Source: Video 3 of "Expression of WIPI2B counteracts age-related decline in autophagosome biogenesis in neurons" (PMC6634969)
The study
The authors culture dorsal root ganglion (DRG) neurons from mice of different ages for 2 days and use live spinning-disk confocal imaging of the distal axon to ask how autophagosome formation compares between ages.

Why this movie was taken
It is part of the description of how autophagy proteins behave at individual puncta. It shows the distal neurite of one DRG neuron from an aged (16-17 month) GFP-LC3B transgenic mouse, also expressing mCh-ATG5 and SNAP-ATG9. Four stacked panels, top to bottom: LC3B, Atg5 and Atg9 in greyscale, then the merge (LC3B green, Atg5 red, Atg9 blue). LC3B labels autophagosomes; ATG5 belongs to the complex that attaches lipid to LC3; ATG9 is a transmembrane protein thought to travel with donor membrane. Author-added arrowheads in the merge point to a punctum; their colour refers to the markers present. Retrograde (towards the cell body) is right. One frame every 3 s; printed clock (min:s) 00:00 to 04:27. Scale bar 2 µm.

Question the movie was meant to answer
How do the LC3B, ATG5 and ATG9 signals at a punctum change over time in an aged neuron?

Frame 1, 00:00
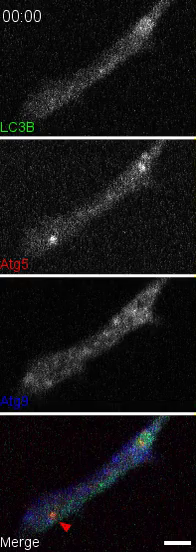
The distal axon of an aged sensory neuron is a main site of autophagosome formation. In the standard pathway, ATG9 vesicles help supply or seed membrane, and the ATG5-ATG12-ATG16L1 complex gathers on the growing phagophore and drives attachment of LC3B to lipid. ATG5 then normally leaves as the autophagosome closes, while LC3B stays on it. In other work on DRG neurons, the finished organelle is carried by dynein toward the soma. A productive site should therefore gain LC3B within minutes of gaining ATG5; the movie tests whether one does so here.

At this moment the axon has assembled ATG5 at a compact site near its distal end, the marked punctum, but has not visibly converted LC3B there: LC3B stays close to its diffuse, largely cytosolic level. This fits an early phagophore or a stalled one, and a single frame cannot separate them. A second ATG5 focus lies toward the cell body, in a swelling where LC3B is also raised, perhaps a more advanced structure, although greater local thickness could contribute. ATG9 fills the neurite with a mottled signal, probably many small vesicles, and is not clearly concentrated at the marked site.

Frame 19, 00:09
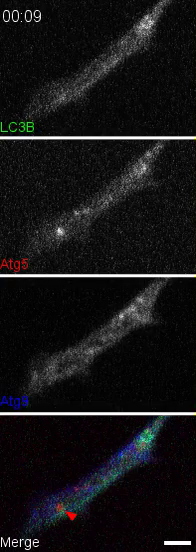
The aged axon keeps ATG5 assembled at the marked site without building a lasting LC3B signal there. A faint LC3B spot appears beside the punctum around 00:06 but is gone by 00:09, so I would not count it as the start of LC3B lipidation. ATG9 vesicles redistribute through the neurite without collecting at the site. Nine seconds is too short to call it stalled.

The punctum moves roughly 0.8 µm toward the cell body, about 0.1 µm/s, while the distal end of the neurite draws in by only about 0.2-0.4 µm and the proximal swelling stays nearly in place. Tip retraction alone therefore does not account for the shift; cytoplasm moving within the bulb or a brief motor-driven step could add to it, and nothing yet suggests a finished autophagosome being hauled by dynein.

In the swelling, the ATG5 focus looks weaker while LC3B stays raised. That would suit ATG5 leaving a more mature structure, but a slight focus shift could do the same.

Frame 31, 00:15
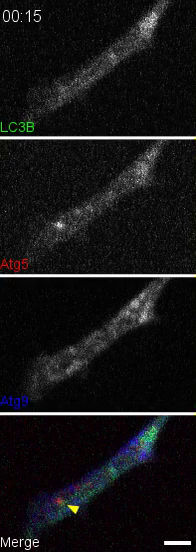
The aged axon may now be starting LC3B lipidation at the marked ATG5 site, but weakly. A small LC3B focus appears by 00:12 against the ATG5 punctum, about 0.3 µm to one side, and is only just visible at 00:15, when the authors' arrowhead changes to score LC3B as present with ATG5. The offset could be LC3B on part of a small phagophore-sized membrane, or movement between channel exposures. ATG5 persists, so nothing suggests closure, and a focus this faint could still prove transient like the one at 00:06.

The punctum shifts less than 0.4 µm, with no directed run toward the soma. ATG9 patches flank the site without concentrating on it, so any ATG9 vesicles there are too few to stand out.

Midway along the neurite, another LC3B focus holds from 00:12 to 00:15 without obvious ATG5, possibly a later-stage structure. In the swelling, ATG5 returned at 00:12 and faded again, so my earlier reading of ATG5 leaving there is unsupported.

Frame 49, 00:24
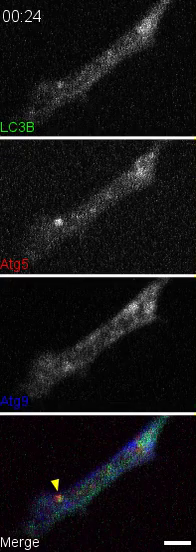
The aged axon is now building LC3B at the marked ATG5 site. LC3B contrast there roughly doubles from 00:15 to 00:24 and stands well above the bulb's background from 00:18 onward, even where it looks dimmer at 00:21. The LC3B focus stays on the same side of the ATG5 focus, and the two shift together slightly toward the neurite margin, so they probably belong to one structure. A gain within about ten seconds of LC3B's arrival fits early lipidation on a small phagophore; the focus is still near the resolution limit, about 0.4 µm wide, so membrane size cannot be read from it.

ATG5 remains compact and about as bright as before, so the site shows no sign of the ATG5 loss expected near closure. The punctum also makes little progress toward the soma. The nearest distinct ATG9 patch lies roughly 0.8 µm away, giving no evidence of bulk ATG9 accumulation there.

In the swelling, ATG5 returns beside the raised LC3B from 00:18 onward, so its dimming at 00:15 was not lasting departure.

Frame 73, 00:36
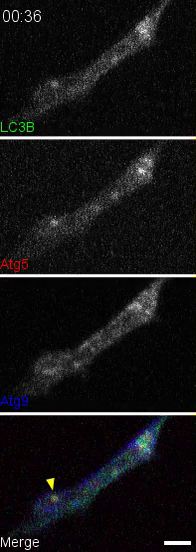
The axon has now lipidated enough LC3B at the marked site for it to persist beside ATG5 in every frame from 00:24 to 00:36. LC3B contrast peaks at 00:27, about two and a half times its level at 00:15, then settles somewhat lower but clearly above the bulb's background. LC3B conjugation is therefore working here, although the focus is still small and shows no separate membrane outline.

ATG5 changes in the opposite direction: its focus stays strong through 00:27, then loses about half its contrast by 00:36 while LC3B holds. This may be the start of ATG5 release, but the swelling's ATG5 has repeatedly faded and returned, and it is bright and compact again at 00:36, so the fall needs to last. The two signals at the marked site now overlap more closely, perhaps because the structure turned.

The punctum drifts about 0.3 µm away from the soma, so it is not undergoing retrograde transport. ATG9 patches shift around it, still without a distinct focus on it.

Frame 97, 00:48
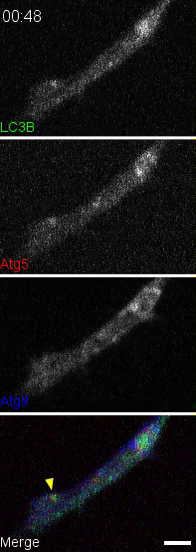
The aged axon keeps LC3B at the marked site while ATG5 there goes on falling. LC3B stays distinct through 00:48, and its total signal is about a third higher than around 00:25, so lipidated LC3B is being held and probably still added slowly. ATG5 is modest at 00:39 and 00:42, rebounds at 00:45 to only about two-thirds of its 00:27 level, then is dim at 00:48. The rebound shows flicker, probably from focus or small changes in bound ATG5, on top of a downward trend that began around 00:30.

The punctum stays almost in place while the distal neurite changes shape around it, so no motor-driven run toward the soma has begun. ATG9 still forms no lasting focus there.

In the swelling, ATG5 spreads into an elongated, multifocal signal beside the raised LC3B, and an ATG9 patch persists on its distal side. Several structures may be crowded there; the ATG9 fringe along the whole shaft suggests a channel offset, so their exact contacts are uncertain.

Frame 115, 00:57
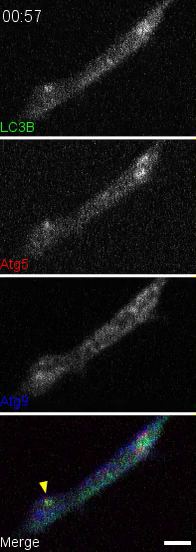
The aged axon is enlarging the LC3B-positive structure at the marked site while ATG5 remains at a reduced level. LC3B is crisp and its focus slightly wider, now about 0.5 µm rather than 0.4 µm, with more total signal than half a minute ago; this fits a growing phagophore, though the width is near the resolution limit. ATG5 is modest at 00:51, then compact and distinct at 00:54 and 00:57, but at about half its opening strength, so it is still present without having recovered.

The paired signals move about 0.5 µm away from the soma while the swelling stays put and the distal neurite rounds into a bulb behind a narrower neck. The structure is probably carried by this remodelling; it is not on a dynein-driven run.

ATG9 gathers in that bulb by 00:54, but its brightest patch at 00:57 lies roughly 1 µm from the punctum, so there is no evident delivery. Midway along the shaft, a brief ATG5 focus seen since 00:48 is gone by 00:57 with no LC3B gathering on it, so it was probably a passing or unproductive cluster. In the swelling, ATG5 remains multifocal beside raised LC3B.

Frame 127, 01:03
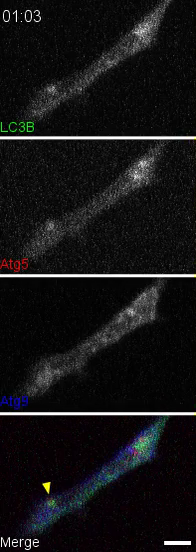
The aged axon keeps ATG5 and LC3B together at the marked site past one minute, with LC3B now the more prominent marker. LC3B is fuller at 01:00 and softer at 01:03; that single dip is within its flicker, while over the past half minute its total signal has clearly risen, as expected if lipidated LC3B is accumulating on a growing membrane. ATG5 stays on the same spot but is weaker, at well under half its opening contrast, so it is declining as LC3B builds. The pair shifts only about 0.3 µm toward the soma, which does not amount to directed transport.

The other change is in the proximal swelling, which broadens into a triangular shape with a pointed side edge. Its raised LC3B and multifocal ATG5 both become more diffuse, perhaps because the remodelling spreads structures apart or moves them out of focus, so this is weak evidence for disassembly. ATG9 patches keep rearranging along the shaft, and the patch in the distal bulb softens without relocating to the punctum, so visible ATG9 delivery is still lacking.

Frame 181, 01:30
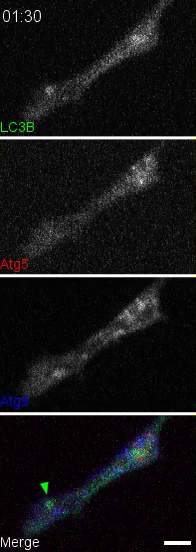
The axon is releasing ATG5 from the marked site while the LC3B-positive structure there keeps growing. The ATG5 focus, in decline since about 00:30, weakens further through 01:21 and cannot be told from the surrounding neurite by 01:24-01:30, where the authors' arrowhead changes to score LC3B alone. LC3B holds its peak contrast while its focus widens to about 0.55 µm, and its total signal is now about twice that around 00:25. Defocus would widen the focus without adding signal, and ATG5 foci persist in the swelling, so neither focus loss nor general bleaching explains the exchange.

ATG5 arriving first, LC3B building, then ATG5 leaving with LC3B kept is the order expected of a phagophore that expands and approaches closure. This is therefore probably a productive event, although no closure marker is imaged, no ring is resolved, and the loss still needs to last.

The punctum barely moves, so retrograde transport has not begun. ATG9 patches regroup in the bulb and swelling, the nearest about 0.8 µm from the punctum at 01:30, without forming a lasting focus on it.

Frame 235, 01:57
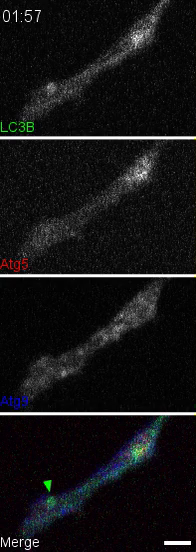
The axon has kept ATG5 off the marked site for about half a minute, which strengthens the case for true release. No ATG5 focus returns there between 01:30 and 01:57. LC3B remains, softening from about 01:42 and fading almost into the background at 01:51, then distinct and broader at 01:57. Lipidated LC3B therefore stays on the membrane, and the flicker is more likely focus than loss and rebuilding.

A broader LC3B structure that has shed its conjugation machinery fits a new autophagosome that is closing or closed. Nothing here reports closure itself and no ring is resolved, so a membrane left open remains possible. The punctum makes no run toward the soma, and the nearest bright ATG9 patch stays about 1 µm away.

ATG5 persists in the proximal swelling, regrouping into bright foci beside and over raised LC3B. This weakens my 01:03 suggestion of disassembly there, although the swelling's narrowing by 01:57 could itself concentrate both signals.

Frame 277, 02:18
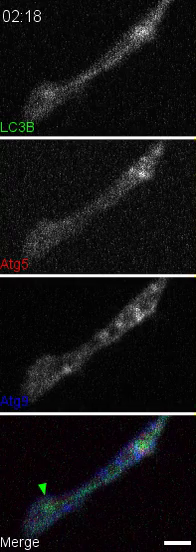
The axon holds a broad LC3B structure at the marked site without ATG5, so the ATG5 loss now lasts nearly a minute and is probably true release. From 01:57 to 02:15 the LC3B spot is about 0.7 µm wide, clearly larger than the 0.4 µm focus around 00:25, which fits an enlarged autophagosome. LC3B is distinct through 02:03, softens from 02:06 and partly blends into the surrounding bulb by 02:15-02:18. Some of the late breadth may therefore come from defocus or from cytosolic LC3B in the rounding bulb, and a dimmer centre at 02:15 is too noisy to call a ring.

The shaft behind the bulb narrows, and the punctum shifts only about 0.2-0.4 µm away from the soma, probably with that remodelling. No retrograde run has begun.

ATG9 patches become more distinct along the shaft and in the swelling, probably through vesicle clustering or crowding, but none settles on the punctum. In the swelling, ATG5 foci keep rearranging beside persistent LC3B, so the axon retains ATG5 at that site while the marked one stays without it.

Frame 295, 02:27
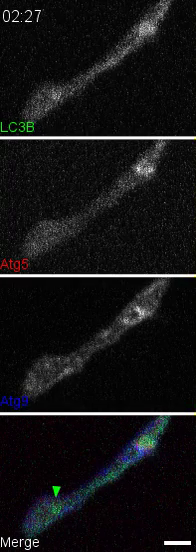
The axon still holds a discrete LC3B-positive structure at the marked site. LC3B is soft at 02:21, then distinct at 02:24 and compact at 02:27, so the blurring at 02:15-02:18 was probably defocus, not dispersal. ATG5 has now been absent for about a minute after LC3B built up, which supports release at or near closure; no closure marker is imaged, and the structure shows no resolved ring.

The punctum shifts about 0.4 µm toward the soma, mostly after 02:24, while the distal tip stays nearly in place. This could be a short motor-driven step, but the proximal swelling shifts by a similar amount, so neurite remodelling may carry it; one step is not a retrograde run.

In the swelling, two ATG5 foci at 02:24 become one compact cluster beside raised LC3B. ATG9 outlines a dark area just distal to it, perhaps where an unlabelled organelle excludes vesicles, and the ATG9 patch near the punctum fades without joining it.

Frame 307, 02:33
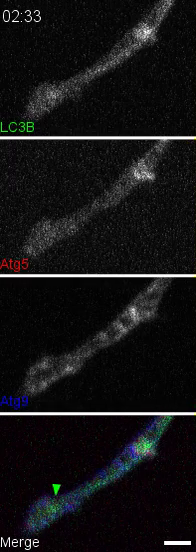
The axon keeps the LC3B-positive structure at the marked site parked, with ATG5 still gone. The punctum barely moves between 02:27 and 02:33, so the short shift toward the soma just before was not the start of a dynein-driven run. LC3B is slightly softer by 02:33, within its earlier flicker, and shows no ring. The site holds its state over these seconds. Parking does not argue against a completed autophagosome, because autophagosomes in distal axons can be stationary or bidirectional before they switch to retrograde runs [PMC10778363].

ATG9 forms a clearer patch on the soma side of the punctum, about 0.7 µm away at 02:30 and nearer 1 µm at 02:33, so it is a neighbour and not a visible delivery. Just distal to the swelling, ATG9 now alternates with several dark gaps, and others lie within the bulb; unlabelled organelles probably exclude ATG9 vesicles there.

In the swelling, LC3B stays concentrated while the compact ATG5 cluster spreads along the margin as a side bulge re-forms, so local reshaping probably redistributes ATG5.

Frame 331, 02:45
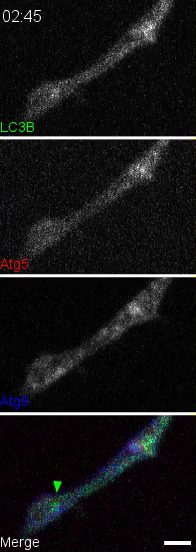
The axon keeps the LC3B-positive structure in place with no ATG5 focus, but an ATG9 patch now comes much closer to it. LC3B is compact at 02:36, soft through 02:42 and distinct again at 02:45, so it is retained without growth or a resolved ring. The structure makes no net progress toward the soma.

The ATG9 patch, about 1 µm away at 02:33, nearly abuts LC3B at 02:39, then spreads along the bulb's margin beside it by 02:45. These are probably vesicles sliding past or crowding at the neck. With no ATG5 return or LC3B gain, and a likely channel offset, the proximity is not evidence of membrane delivery.

In the swelling, ATG5 tightens by 02:39 between raised LC3B and an ATG9 patch, then weakens by 02:45. Such an arrangement could suit a forming phagophore, but ATG5 has fluctuated here throughout. The dark ATG9 gaps distal to it also shift and soften, as moving organelles would produce.

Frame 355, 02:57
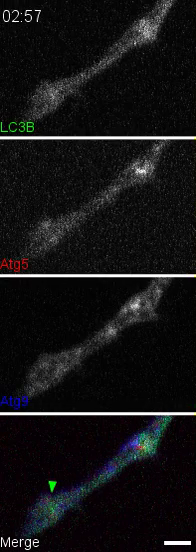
The axon still keeps the marked structure LC3B-positive, parked and without a lasting ATG5 focus. LC3B varies from distinct to soft and is modest at 02:57, within its earlier flicker, with no growth or ring. The structure drifts about 0.3-0.4 µm away from the soma as the neck reshapes, so retrograde transport has not begun. The ATG9 patch beside it is still compact at 02:48, then disperses by 02:54 with no lasting LC3B gain or ATG5 return, which supports passing or crowded vesicles over delivery.

The swelling is more active. ATG5 regains a compact focus, brightest at 02:57, so its weakening at 02:45 was again temporary. From 02:51 it sits between a tight ATG9 patch and the raised LC3B, an arrangement that could suit a forming phagophore, although LC3B there stays broad and the channel offset leaves contact uncertain. Farther down the shaft, ATG9 condenses into a focus that stays in place through 02:57, probably clustered vesicles that have paused.

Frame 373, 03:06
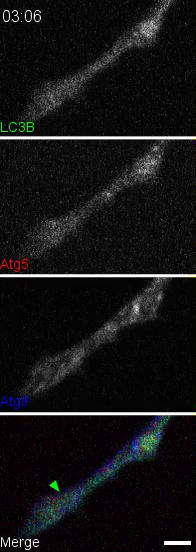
The axon may be starting a new autophagosome site along the shaft. A small ATG5 focus appears by 03:03, close to the ATG9 cluster that was there at 02:57, and is still present at 03:06. LC3B does not concentrate there, so this could be ATG5 recruitment before lipidation, near paused ATG9 vesicles. Two frames cannot exclude a passing cluster like the shaft focus that came and went around 00:50, and the channel offset leaves contact uncertain, especially as ATG9 softens by 03:06.

The marked structure remains without a clear ATG5 focus. LC3B blurs at 03:00, is compact at 03:03, then merges into the bulb's general signal at 03:06 as the bulb lengthens. The arrowhead moves about 0.5 µm toward the soma, but with no crisp punctum to follow, remodelling explains this as well as a motor-driven step.

In the swelling, ATG5 spreads and weakens while the ATG9 patch stays compact beside raised LC3B. The phagophore-like arrangement at 02:57 therefore did not progress to visible LC3B gain, although ATG5 has returned here before.

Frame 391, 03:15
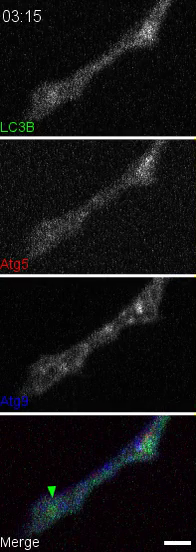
The axon did not sustain the possible new autophagosome site along the shaft. Its ATG5 focus is already broader at 03:09 and is lost in the shaft signal by 03:15, while the ATG9 cluster stays and sharpens without any LC3B gain. ATG5 was therefore probably a passing cluster or an unproductive recruitment, and paused ATG9 vesicles alone did not hold it there.

The marked site still has LC3B without a clear ATG5 focus. LC3B is a modest spot again at 03:09, soft at 03:12 and visible at 03:15, still without growth or a ring. It shifts about 0.4 µm away from the soma as the bulb rounds up and the swelling stays put, so the shift toward the soma at 03:06 did not begin a retrograde run. ATG9 shows dark gaps in the bulb, probably unlabelled organelles excluding its vesicles.

In the swelling, ATG5 tightens again by 03:15 between the persistent ATG9 patch and raised LC3B, another return rather than clear progress.

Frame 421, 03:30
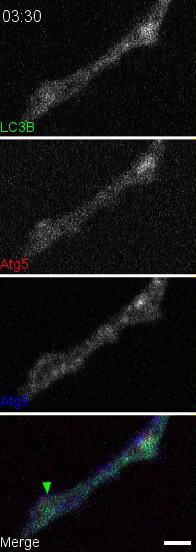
The axon still shows faint LC3B at the marked site, two minutes past ATG5 loss, but it is now hard to separate from the bulb. LC3B is clearest at 03:21, softens at 03:24, and is a broad patch at 03:27 and 03:30, barely above the bulb's own mottling. The structure has therefore become less distinct since its growth earlier; defocus, more cytosolic LC3B in the bulb or some loss of LC3B from the membrane could each explain that. ATG5 rises slightly in the bulb by 03:30, but as a broad patch rather than a focus, so local thickness explains it better than renewed recruitment. ATG9 outlines a dark area overlapping the LC3B spot, perhaps an organelle excluding its vesicles, though the channel offset makes this uncertain. The site shifts about 0.4 µm away from the soma as the bulb reshapes, while the swelling stays put, so retrograde transport has not begun.

Just distal to the swelling, a small LC3B focus appears by 03:21 and holds nearly in place through 03:30 without a clear ATG5 partner. It may be a small LC3B-positive membrane, possibly one that has already lost ATG5, but its origin was not seen. Within the swelling, ATG5 and the neighbouring ATG9 patch persist without clear LC3B gain.

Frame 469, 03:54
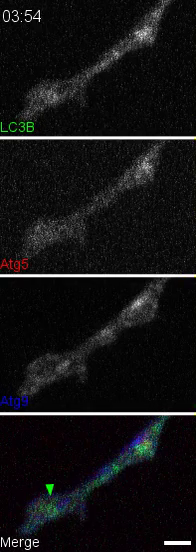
The axon's LC3B structure at the marked site is barely distinguishable from the bulb for much of this interval. LC3B stays broad and soft until about 03:48 and is more distinct at 03:54, so the structure is probably still there but drifting in and out of focus; its size cannot be judged here. ATG5 stays spread through the bulb without a lasting focus, so the slight rise at 03:30 was not renewed recruitment. The site shifts only about 0.2-0.5 µm toward the soma, no more than its earlier drifts.

The bulb itself remodels, extending a side process about 1 µm long from its soma-facing end, clear from 03:45. ATG9 and weaker LC3B and ATG5 signals enter it, so it is probably an actin-driven protrusion filling with cytoplasm and some vesicles.

The LC3B focus near the swelling holds until 03:45 and brightens at 03:48; by 03:54 a focus lies about 1.4 µm farther distally. If it is the same structure, it moved away from the soma, but it could be a different one. In the swelling, ATG5 persists beside LC3B and the ATG9 patch.

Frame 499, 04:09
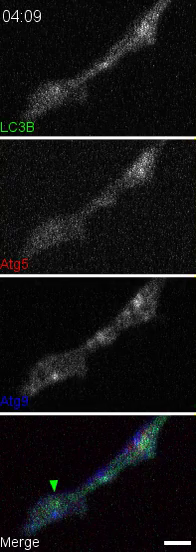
The axon keeps the marked structure LC3B-positive and parked, now more than two and a half minutes after ATG5 left. LC3B blurs at 03:57 and tightens to a small spot by 04:09; at 04:06 it briefly outlines a ring-like shape under 1 µm across, as an autophagosome would, but one noisy frame is weak evidence. It shifts only about 0.3 µm toward the soma, and ATG5 stays diffuse in the bulb.

ATG9 vesicles in the bulb gather into a compact focus from 04:00, which persists to 04:09 about 0.7 µm from the LC3B spot. LC3B does not grow and ATG5 does not return, so this is probably vesicle clustering rather than delivery. The bulb's side process shortens to a blunt corner, so that protrusion was temporary.

Along the shaft, an LC3B focus blurs at 03:57 but is seen from 04:00 to 04:09, ending about 1 µm distal to the one at 03:54, beside a persistent ATG9 cluster. It is probably the same structure drifting away from the soma. In the swelling, ATG5 compacts beside the ATG9 patch at 04:00-04:03, then spreads again without clear LC3B gain.

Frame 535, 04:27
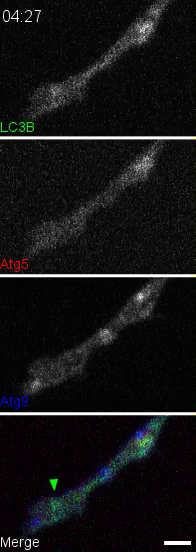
The axon ends the movie with the marked site still carrying weak LC3B and no ATG5 focus. LC3B softens at 04:15-04:18 and is too indistinct at 04:21 for the authors to mark, then returns as a modest spot by 04:24-04:27, probably through focus changes. ATG5 came first, LC3B then rose about twofold and its focus widened, and ATG5 left with LC3B kept for three minutes, so I favour a productive event: a small autophagosome that formed and has stayed where it was made. Staying put does not count against this, because distal autophagosomes can be stationary or bidirectional before retrograde runs begin [PMC10778363]. Closure itself was not imaged, LC3B is faint late on, and this neuron alone cannot show an age effect.

ATG9's focus in the bulb is gone by 04:12, while a patch gathers nearer the distal tip, about 1.6 µm from the LC3B spot by 04:27; its vesicles probably dispersed or moved on without lasting association. Along the shaft, the LC3B focus fades by 04:15 while the ATG9 cluster persists, and another LC3B focus shows at the bulb's neck at 04:15-04:18; whether the first moved there is uncertain. In the swelling, LC3B tightens by 04:24 beside persistent ATG5 and ATG9, but it has varied similarly before.

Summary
Neurons make many autophagosomes in the distal axon. In the standard pathway, ATG9 vesicles help seed or supply membrane, the ATG5 complex drives LC3B lipidation, ATG5 leaves around closure, and the LC3B-coated organelle later moves toward the soma. This aged axon begins with a compact ATG5 site lacking distinct LC3B (00:00). LC3B appears beside it by 00:12-00:15, and its contrast more than doubles by 00:27. Its total signal then keeps rising, to about twice the 00:25 level by 01:06-01:30, while its focus widens from about 0.4 to 0.55 µm. ATG5 declines from about 00:30 and is gone by 01:24-01:30, with no lasting return. LC3B remains alone, broad at 01:57-02:15, then fainter and flickering until 04:27, without a clearly resolved ring or retrograde run. The structure shifts mostly as the distal bulb reshapes. ATG9 vesicles cluster and disperse nearby without forming a lasting focus on it. In the proximal swelling, ATG5 repeatedly compacts and spreads beside raised LC3B. The marked site probably made a small autophagosome, so this is best read as a productive event, although closure itself was not imaged.

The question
The movie largely answers this. At the marked punctum, ATG5 comes first (00:00), LC3B joins by 00:12-00:15 and builds as ATG5 declines (for example 00:48), and LC3B alone remains after 01:24-01:30 (01:57, 04:27). ATG5 is therefore lost about 70 s after LC3B is first scored. ATG9 shows no sustained enrichment there; the close approach at 02:39-02:45 brings no LC3B gain. Companion movies give the contrast: in another aged neuron, a punctum marked productive runs through the same order, ATG5, then both, then LC3B alone, and stays in one swelling for about five minutes afterwards, whereas stalled sites keep ATG5 or ATG13 with ATG9 for ten minutes without LC3B being scored. The marker order here is clear; the final state is less so, because LC3B is faint and often blurred after about 02:40 (03:06), and ATG5 recruitment began before the movie. One punctum in one aged neuron, without a young comparison, cannot show an age effect.

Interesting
1. ATG5 in the swelling repeatedly compacts and spreads beside raised LC3B, often near an ATG9 patch after 02:51, in the same axon where the marked site runs its course in about 90 s. This could be repeated unproductive assembly or several crowded sites moving through focus. Confidence is moderate for the fluctuation, low for its cause. Fast volumetric imaging with a WIPI2 marker, then correlative electron microscopy, could separate these.

2. ATG9 changes from a mottled signal (00:00) to a few bright patches (04:27). A shaft cluster seen from 02:57 has a brief ATG5 neighbour at 03:03-03:06 but outlasts it; a similar brief ATG5 focus at 00:48-00:54 also gained no LC3B. Vesicles may pause or be trapped there. The clustering is fairly clear; the link to ATG5 is weak. Single-vesicle tracking, endosome markers and channel-registered imaging would test it.

3. The LC3B structure stays parked for three minutes after ATG5 loss while the bulb remodels. It may be closed but not yet fused with endosomes or loaded with active dynein, still unclosed, or held by the cytoskeleton. The lack of a run is clear; the reason is unknown. STX17 or a closure assay, dynein-adaptor imaging and mild actin disruption could distinguish these.

